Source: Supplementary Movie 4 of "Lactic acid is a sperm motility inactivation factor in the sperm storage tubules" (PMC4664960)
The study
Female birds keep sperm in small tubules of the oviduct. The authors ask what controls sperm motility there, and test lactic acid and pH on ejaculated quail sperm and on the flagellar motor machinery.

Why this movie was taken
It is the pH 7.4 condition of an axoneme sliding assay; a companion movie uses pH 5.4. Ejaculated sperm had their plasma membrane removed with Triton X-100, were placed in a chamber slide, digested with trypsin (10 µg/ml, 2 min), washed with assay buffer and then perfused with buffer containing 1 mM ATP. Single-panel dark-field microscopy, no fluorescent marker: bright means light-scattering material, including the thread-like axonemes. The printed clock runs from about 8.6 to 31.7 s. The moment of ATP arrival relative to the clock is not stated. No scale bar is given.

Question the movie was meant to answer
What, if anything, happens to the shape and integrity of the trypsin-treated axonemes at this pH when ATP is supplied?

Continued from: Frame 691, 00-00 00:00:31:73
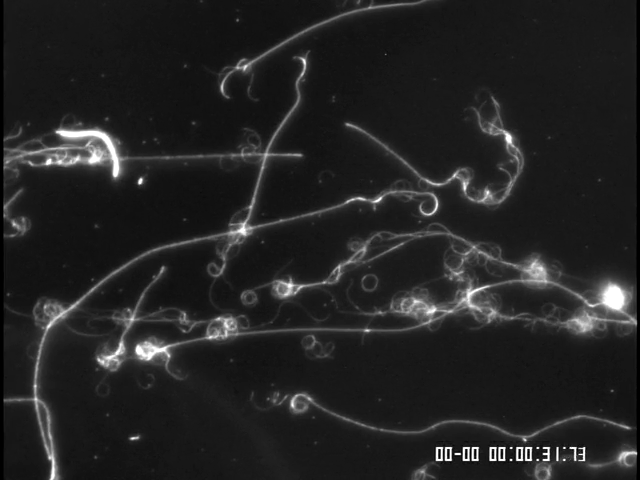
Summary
The quail sperm axoneme is a bundle of microtubule doublets, with dynein arms that use ATP to push each doublet along its neighbour. Trypsin should have weakened the links that normally turn this sliding into bending, so active dynein should pull the bundle apart.

From 8.6 to about 15.5 s the axonemes kept their shape, apart from one loose strand, although some already carried coils. At about 15.6 s several shifted abruptly in one direction, probably as perfusion flow arrived. From about 17.0 to 19.3 s many came undone: coils ran along shafts, some stretches thinned, and bundles gathered into tangles. Disassembly then continued in episodes. The serpentine axoneme became a braid after 20.4 s, the arch, already looped at its shoulders, split at 24.5–24.8 s, and the lower horizontal axoneme slackened and bulged at 25.3–26.5 s. It slowed by 31.7 s, with several shafts still continuous. Dynein sliding probably separated the doublets, while elastic recoil curled them.

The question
At pH 7.4 many trypsin-treated axonemes lost their integrity, splitting lengthwise and fraying into curled, tangled bundles. The movie answers this clearly for shape and only partly for cause. Comparing 8.6 and 15.5 s shows a stable baseline. The 19.25 s frame shows the first widespread disassembly, 26.25 s the split arch and serpentine braid, and 31.73 s the lasting result, with some shafts intact.

The onset about 1.5 s after the jolt, and thinning paired with gathered bundles, favour ATP-driven dynein sliding. Later hazy bands, probably carried by flow, crossed the field without shifting the shafts beneath. In the companion pH 5.4 movie a similar jolt moved axonemes and curled a few ends, but most shafts then stayed single to the end, so flow alone is a poor explanation. However, ATP arrival is unmarked, doublets are unresolved, and recoil contributes. One movie per pH cannot establish pH dependence or the fraction disintegrated.

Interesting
1. Freed bundles repeatedly form rings, and one detached ring persists from 8.6 to 31.7 s. Doublets may have an intrinsic curvature, normally suppressed in the intact axoneme. I am moderately confident. Measuring ring diameters, with electron microscopy to count doublets per ring, with and without ATP, would test it.

2. Disassembly is uneven and episodic: the long curved and uppermost shafts survive beside shredded neighbours, and taut stretches fail suddenly. The unevenness is clear; its cause, perhaps surviving links or glass adhesion, is a guess. Varying trypsin dose and surface coating, adding a dynein inhibitor, and marking ATP arrival with dye would separate these.

3. The thick sperm head bends, mainly between about 24.6 and 26.2 s, then holds. Attached bundles may pull it, or trypsin may have softened it; confidence is low because its blurred end sharpens as it moves, so part of the change is probably tilt. Three-dimensional imaging, and controls without ATP or trypsin, would test this.

